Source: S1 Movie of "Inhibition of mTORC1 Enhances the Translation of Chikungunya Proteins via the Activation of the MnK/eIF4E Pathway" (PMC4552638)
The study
The authors infect cultured cells and mice with Chikungunya virus (CHIKV), block or raise the activity of the metabolic sensor complex mTORC1 with drugs or siRNA, and test what this does to infection and to the making of viral proteins.

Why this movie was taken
It is the untreated control, paired with a second movie in which the mTORC1 inhibitor TORISEL is present. Mouse embryonic fibroblasts were infected with CHIKV-GFP (MOI = 1) without TORISEL. This recombinant virus carries GFP under its subgenomic promoter, so green reports viral gene expression in a cell; uninfected cells are not labelled. Single panel, GFP channel only, IncuCyte live imaging with a 20× objective, one frame per hour; the printed clock runs from day 0, 0:00 to day 1, 0:00. Whether clock zero is the moment of infection is not stated. Scale bar 300 µm.

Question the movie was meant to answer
How does the GFP signal in the infected culture behave over about a day without the drug, in number, brightness and position of cells?

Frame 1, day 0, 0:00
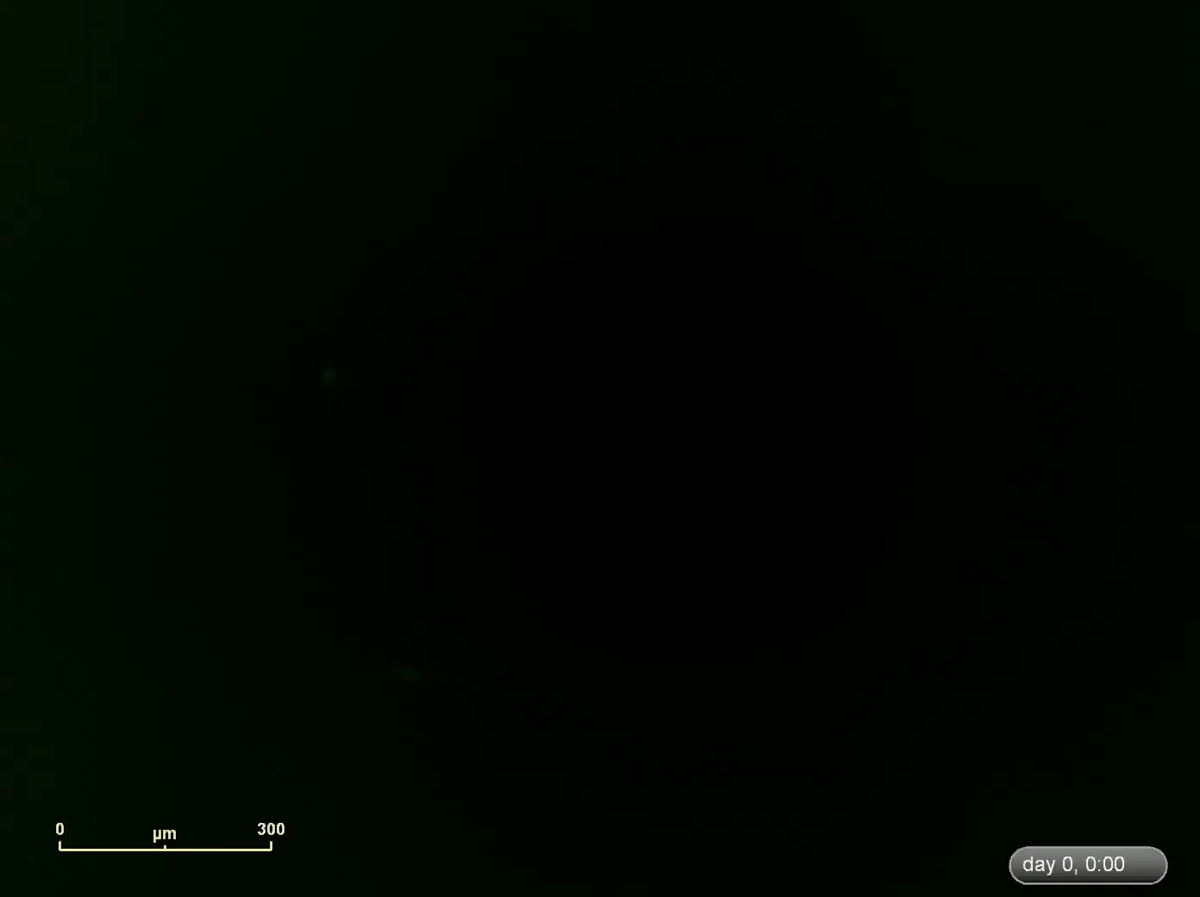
The culture is almost silent for viral gene expression: only two fibroblasts, if they are cells, give a barely detectable signal, one compact and one spindly with a thin process. They may be the earliest GFP expressers, but at this level autofluorescence or debris is possible. The diffuse glow toward the edges has no cell shape and is probably background.

The system is a sheet of mouse fibroblasts, unseen unless they express GFP, and an RNA virus that depends on their ribosomes. From other work on alphaviruses, the virus enters through endosomes, its genome is translated directly into replicase, and the replicase copies the RNA through a minus strand. It then transcribes a subgenomic RNA, the source of structural proteins and, here, GFP. A GFP-positive cell has therefore passed entry, replication, subgenomic transcription and translation; darkness cannot separate uninfected cells from those still in the earlier steps. At MOI 1, chance alone would leave about a third of cells without an infecting particle, if the titre holds for these fibroblasts.

mTORC1 normally promotes cap-dependent host translation and growth and restrains autophagy. It is left uninhibited here, so this movie sets the baseline for how many cells switch on, how strongly and where, against which TORISEL can be judged.

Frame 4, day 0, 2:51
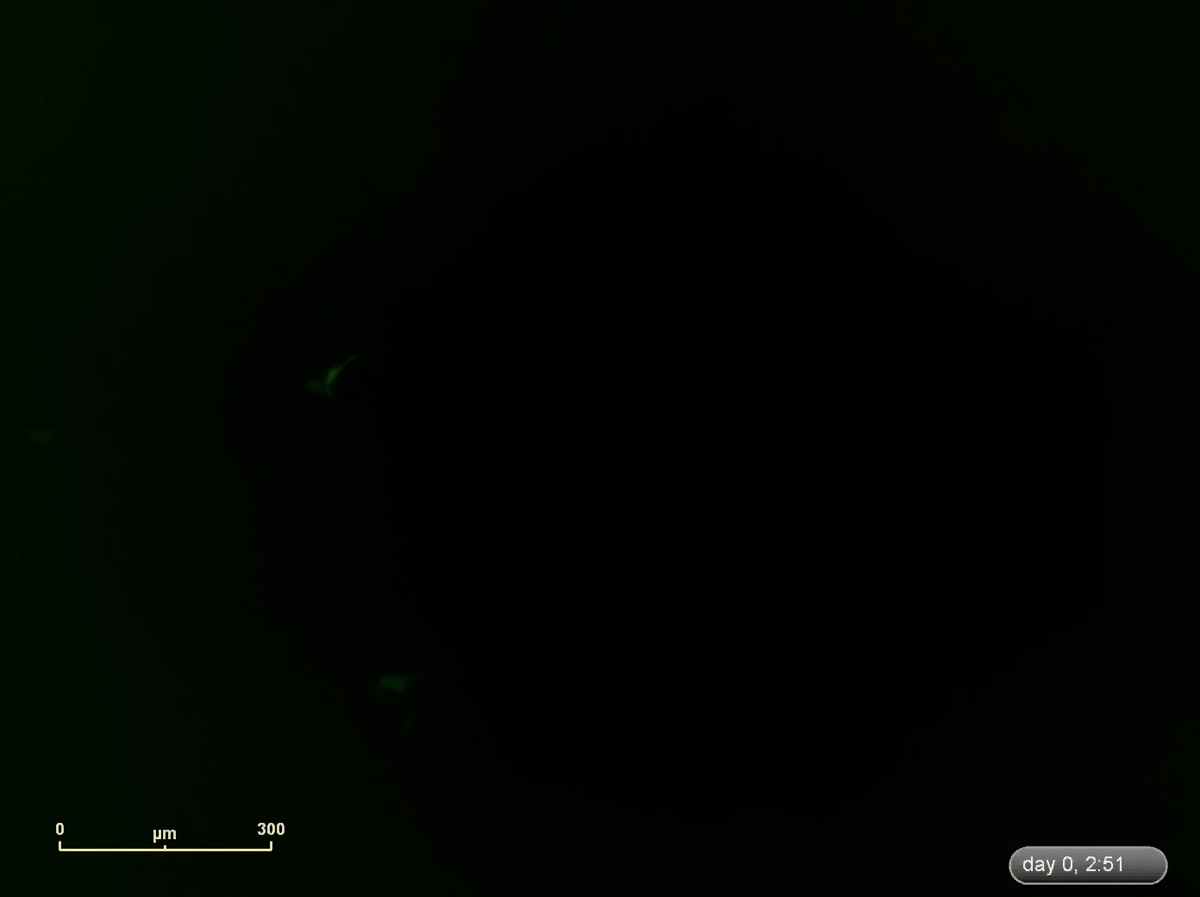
The first two fibroblasts are building up GFP, so the viral subgenomic promoter is probably active in both. Their signal rises step by step over nearly three hours while both change outline and the lower one shifts by roughly 20 µm. This makes the debris or fixed autofluorescence I allowed for earlier unlikely: these are living, motile cells. The upper one, compact before, now shows a bright spindle with a thin process beside a dimmer lobe, either a flat part of the same cell or a second positive cell against it.

Two more very faint bodies have become detectable. One lies far from both, near the field's edge; that distance and timing fit an independent first-round infection reaching threshold later better than spread from a neighbour, though it could have crawled in. The other, dimmer still, lies about 60 µm below the lower fibroblast. It could be a slower first-round neighbour or an early local transmission, and one frame cannot tell which.

In other alphavirus work, subgenomic reporters take several hours to appear, so infection probably preceded clock zero. The slow rise presumably combines growing RNA template, translation and GFP maturation; stable GFP records accumulated output, not the current rate. Most of the culture remains silent.

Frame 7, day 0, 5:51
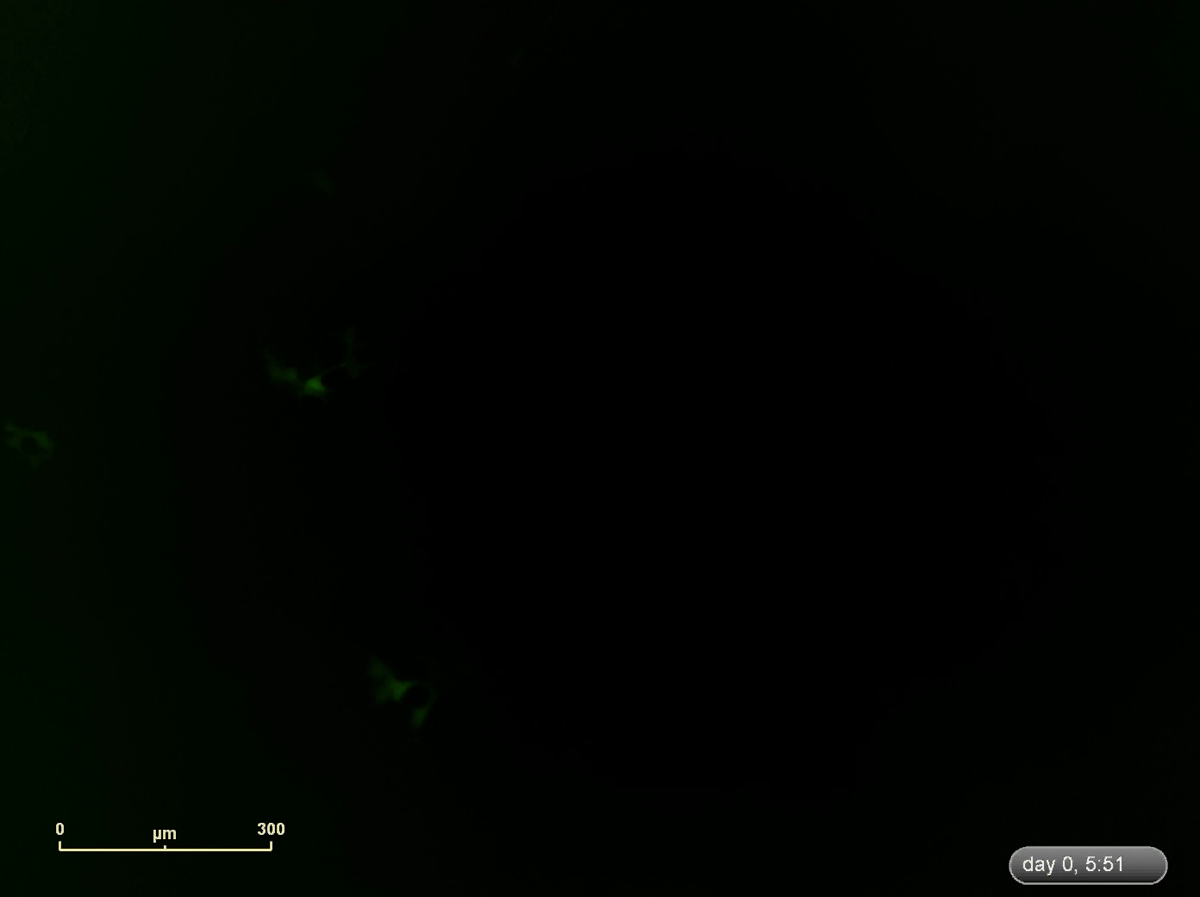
Viral gene expression is now building in small local groups. Beside the upper fibroblast, dim patches emerge and strengthen over successive hours, one at the far end of its thin process, while its bright body becomes more compact but stays joined to that process. Below the lower cell, a patch barely detectable three hours ago becomes distinct and is joined to it by a thin arc, and another has appeared on the opposite flank since 4:51. The edge cell brightens into a ring about a dark centre, probably an unlabelled neighbour or gap, since free GFP usually enters nuclei.

The patches are probably neighbours crossing the GFP threshold, though spreading lamellae could account for some. Local second-round infection is plausible because the subgenomic RNA also encodes the structural proteins needed for budding; shared first-round infection or division of an infected cell remains possible. A fourth, very faint site, about 250 µm from the upper group, fits independent late onset.

The rest of the field remains silent, so either effective infection is well below the nominal MOI 1 or many infected fibroblasts are slow or restrictive, perhaps through interferon.

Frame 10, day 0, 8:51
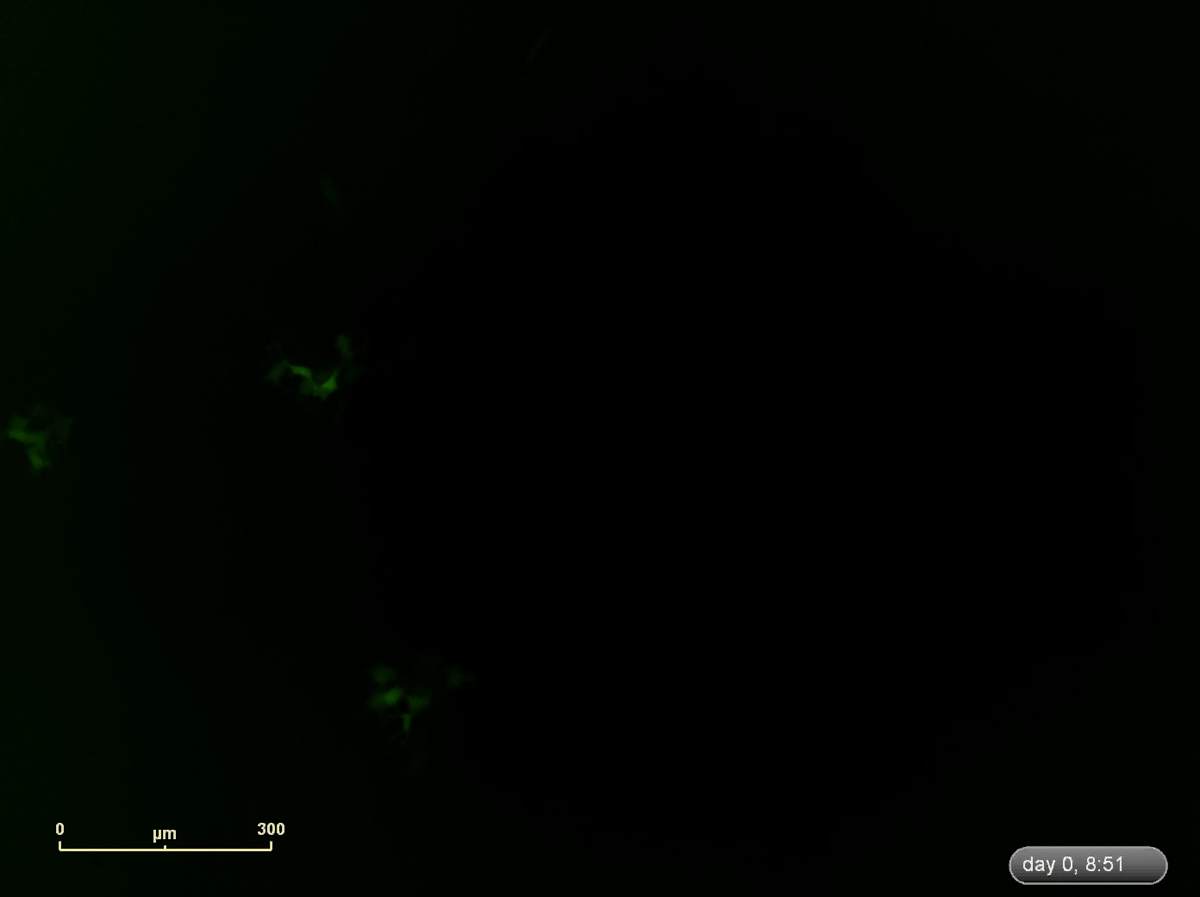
Viral gene expression is now spreading outward from the three established foci. Around the lower fibroblast, the GFP-positive patches separate into about four or five distinct bodies. A new one about 90 µm from the founder goes from barely detectable to clear over two hours, with a fainter one appearing below. The edge focus gains dim neighbours on its inner side, and the upper focus brightens into a chain, including the cell at the far end of its process.

Discrete bodies weaken the spreading-lamella explanation, and so many in under nine hours is too many for division of one infected cell. Local second-round infection by newly budded virus is now the best guess, though late first-round neighbours could still contribute.

The edge ring's dark centre closes within an hour as its cells rearrange, so it was probably a gap. The compact upper body is now stretched, so its compaction was probably not early death.

The isolated fourth cell elongates but stays dim, and a very faint, thin fifth is detectable far from the foci. No positive cell is clearly lost.

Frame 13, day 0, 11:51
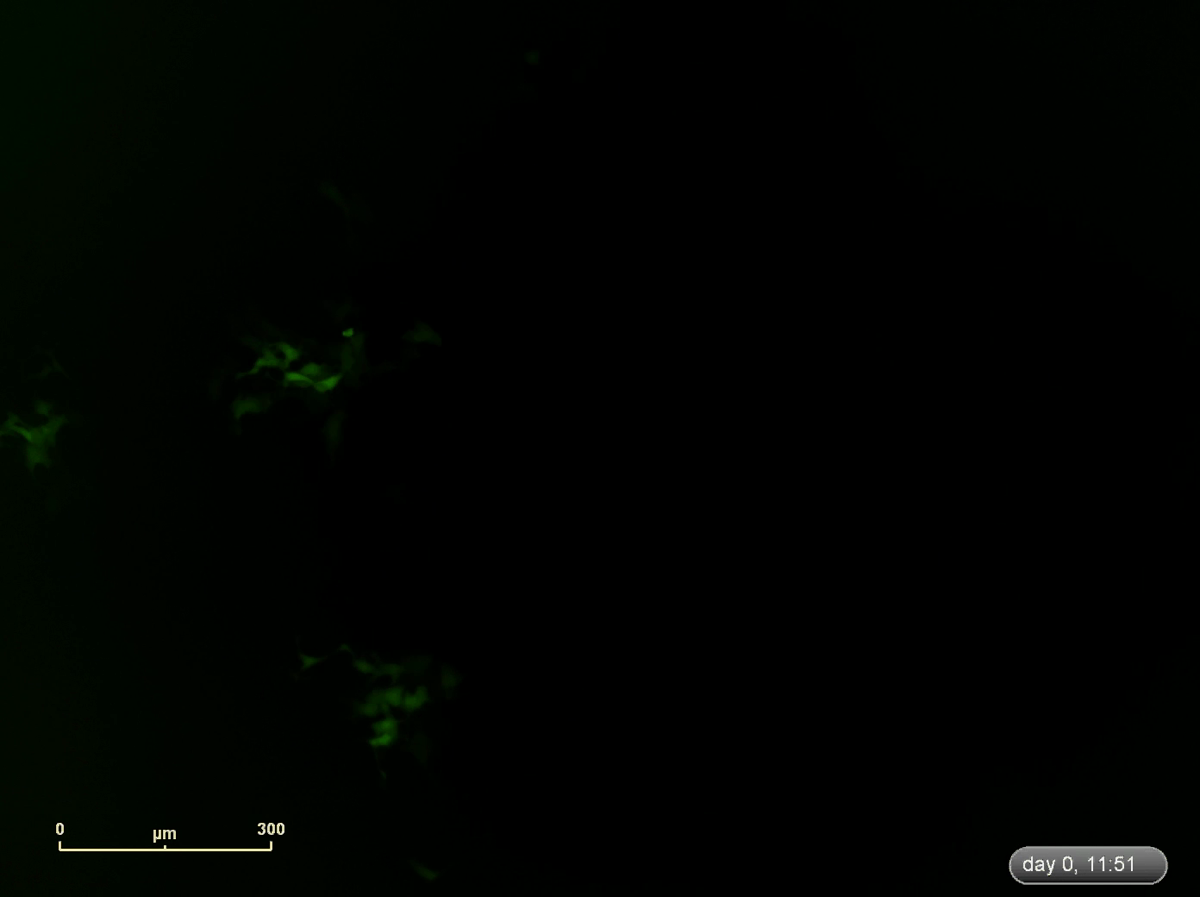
Local spread is now recruiting fibroblasts faster around two foci than around the third. The upper focus gains GFP-positive cells on several sides: one on its outer flank goes from barely detectable to clear in about two hours, and another appears roughly 100 µm away on the opposite side. The lower focus adds bodies and a spindly cell at the end of a long thin process. The edge focus mostly rearranges, with one faint cell only now emerging above it, though part of it may lie outside the field.

Staggered onsets around older, brighter cells strengthen the case for second-round infection by released virus. Alphaviruses can also pass through cell contacts, which these frames cannot distinguish. Cell migration may carry infection outward too. The isolated fourth cell, still dim, now has a barely detectable body against it, perhaps its first recruited neighbour.

Within the last hour, a small, bright, compact body appears beside the upper focus where an elongated cell lay. It could be mitotic rounding, early cytopathic retraction or a shed fragment. The distant fifth cell compacts from a thin spindle. A new cell about 200 µm beyond the lower focus, first detectable at 10:51, could be late first-round or longer-range spread. Most of the culture remains silent.

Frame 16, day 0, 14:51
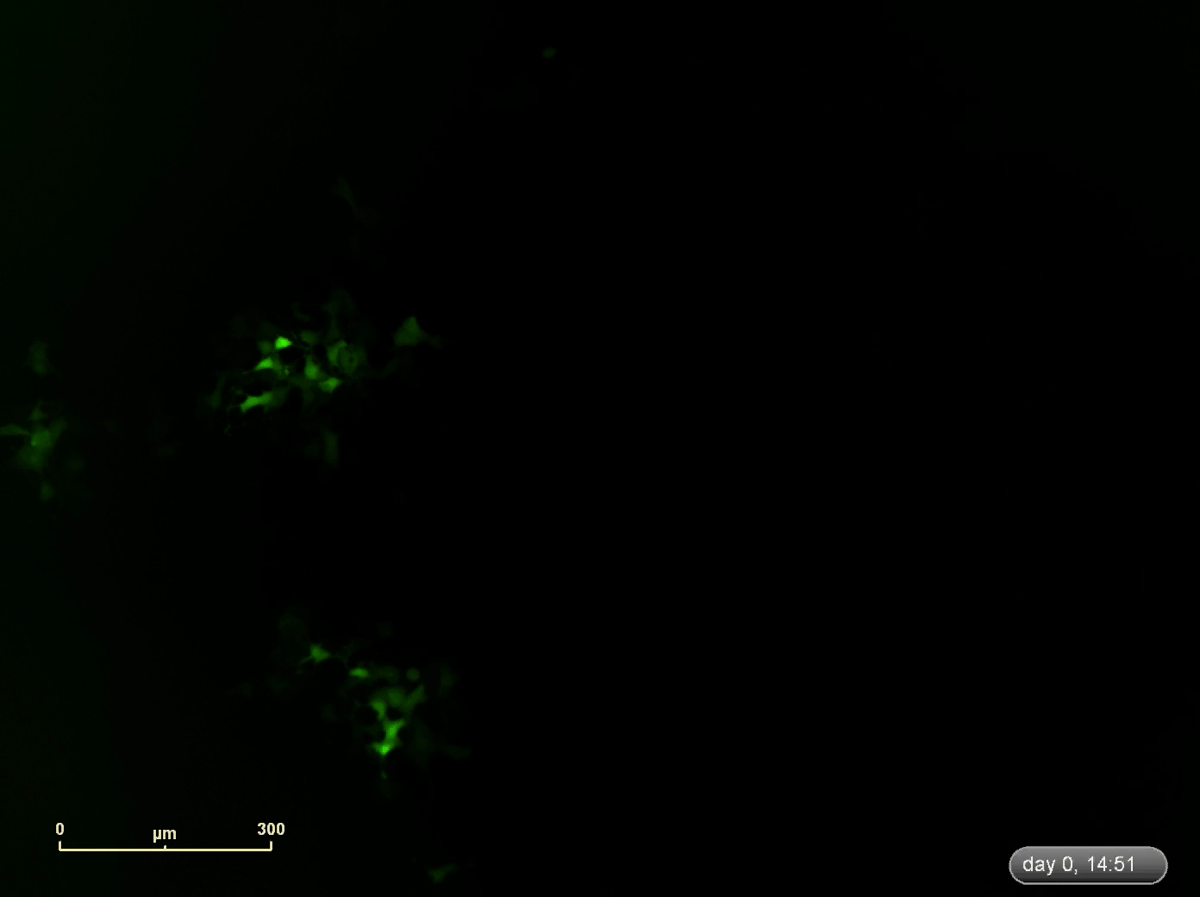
The infection is advancing as a halo of new expressers around an increasingly productive core. In the two larger foci, the older fibroblasts brighten hour by hour, so they are probably still making GFP faster than they lose it, while very faint neighbours appear on the flanks. The edge focus now recruits too, with one cell clear above it by 12:51 and another below by 13:51, so its earlier lag was temporary. Dim patches also emerge between it and the upper focus, which released virus or migrating cells could have seeded.

Several bright core cells become compact and dark spaces open among them. This could be early cytopathic retraction, which would also concentrate GFP, but ordinary movement around gaps or GFP-negative cells remains possible.

The small bright body beside the upper focus is gone within an hour while dim cells remain there, favouring a shed fragment or brief mitotic rounding over lasting retraction. The isolated fourth cell hardly brightens and has only one or two very dim bodies beside it, while the compact fifth has no clear companion. Not every expresser has seeded a focus, and weak output in these two may be part of the reason.

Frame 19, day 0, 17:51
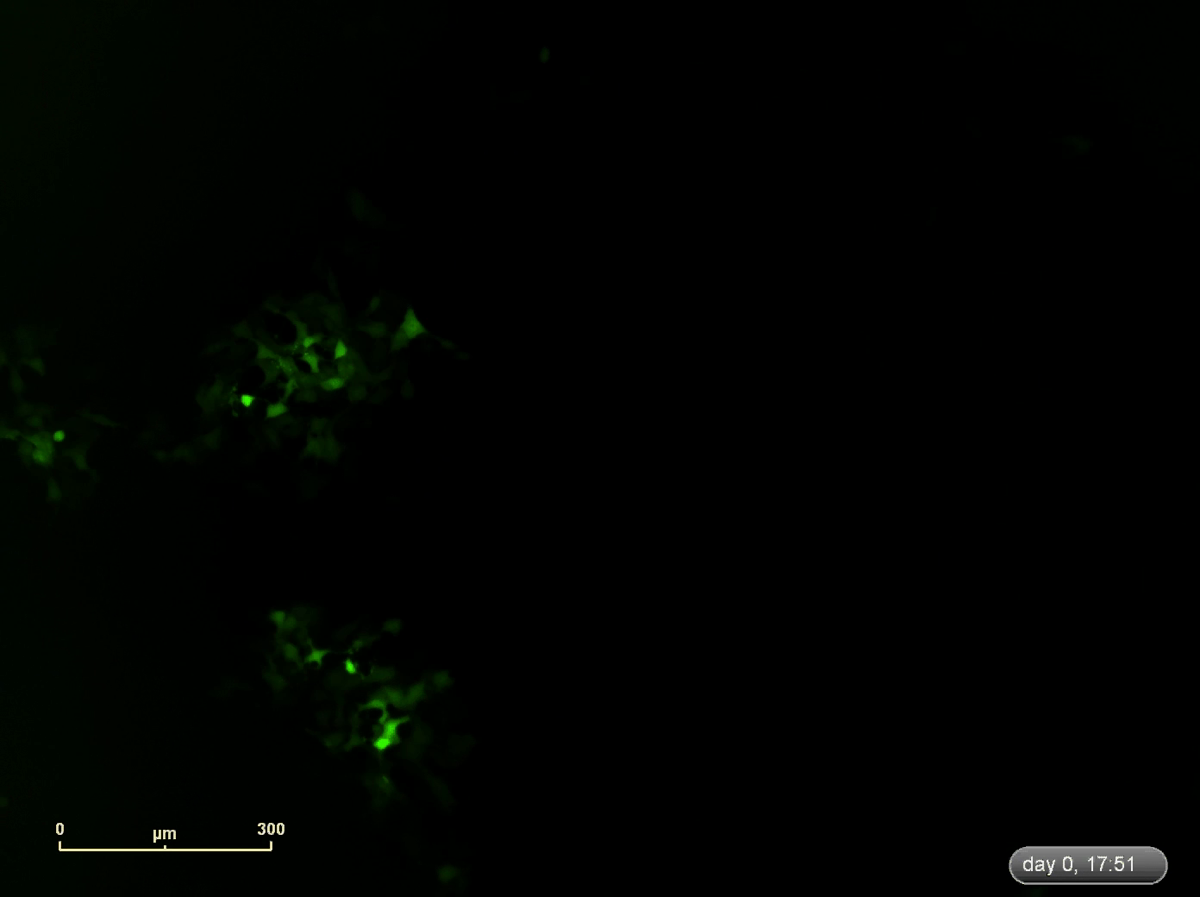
The infection now appears to be killing cells at its core while still recruiting at its rim. In the upper focus, one of the brightest fibroblasts disappears by 15:51. A stretched cell beside it contracts into a compact, intense body by 16:51 and is gone an hour later, with only dim cells and a dark space around its site. GFP is too stable to decay that fast, so membrane rupture or detachment is probable. Two more elongated cells, one in each large focus, contract amid small GFP-positive fragments and stay compact. These two keep most of their GFP, so their membranes are probably still intact; cytopathic retraction with blebbing is plausible, but death is not shown.

In the edge focus, a round, bright body about 14 µm across appears against the core by 17:51, probably a cell rounding or a loosened one settling there.

Meanwhile, dim expressers widen all three foci. The patches between the edge and upper foci become clearer, nearly bridging them, as local spread would predict. A very faint site appears far across the silent culture by 16:51, probably a late independent or virus-seeded infection. The isolated cell nearest the top stays dim and without clear companions.

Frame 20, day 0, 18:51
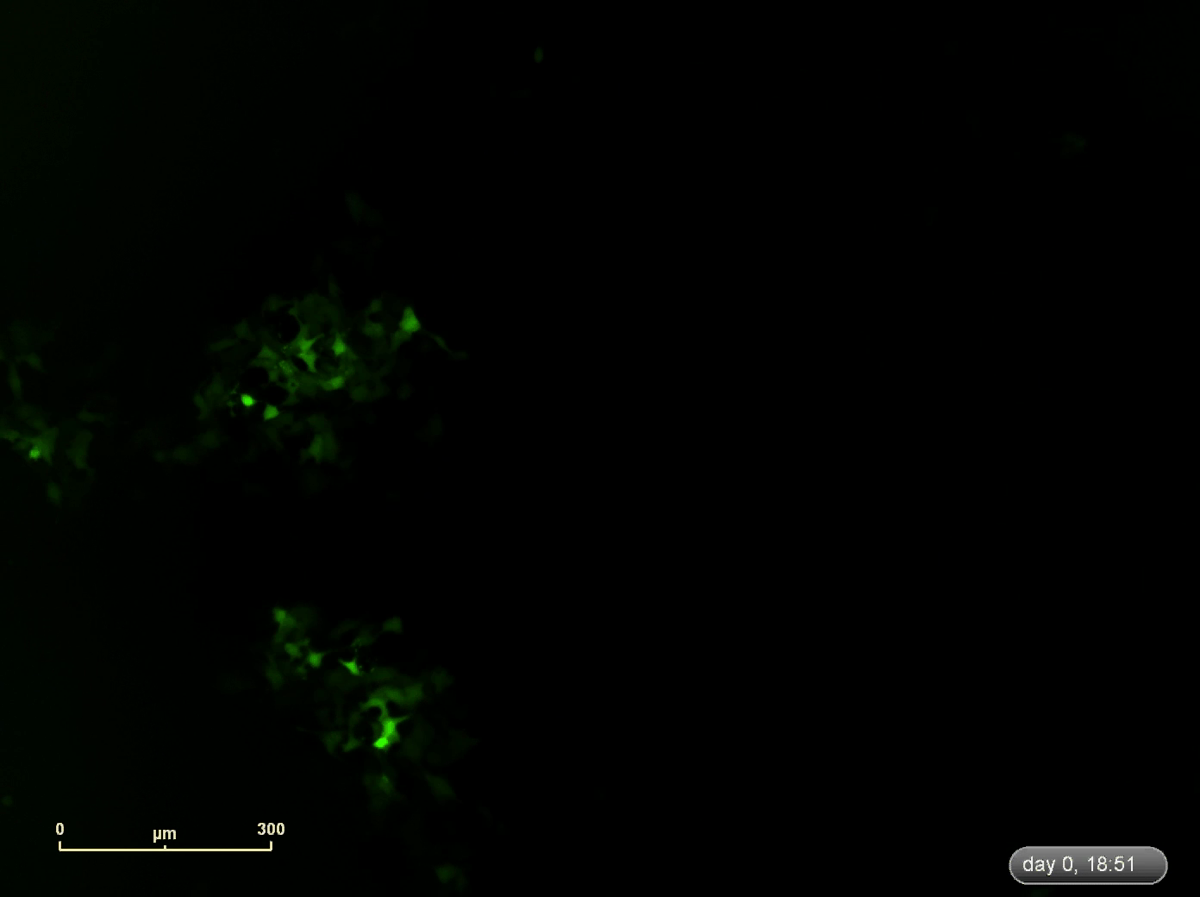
The infected cores are now changing shape more than they are expanding. In the lower focus, the compact cell beside the fragments has an angular outline with pointed arms again at the same site. If it is the same fibroblast, it was still able to re-spread, so contraction alone does not mark death here. Its counterpart in the upper focus stays round and intense beside small fragments, still consistent with cytopathic retraction, while a neighbour becomes more compact. A star-shaped cell in the lower focus also pulls in its arms.

In the edge focus, the round bright cell is gone from its position, and a body of nearly the same size and GFP content lies about 40 µm away. It has most likely moved while loosely attached, although loss of one cell and rounding of another cannot be excluded.

Recruitment is modest: a very faint patch appears beyond the upper focus's lower flank, probably a neighbour crossing the GFP threshold. The gap between the two large foci remains silent, so spread is still short-range.

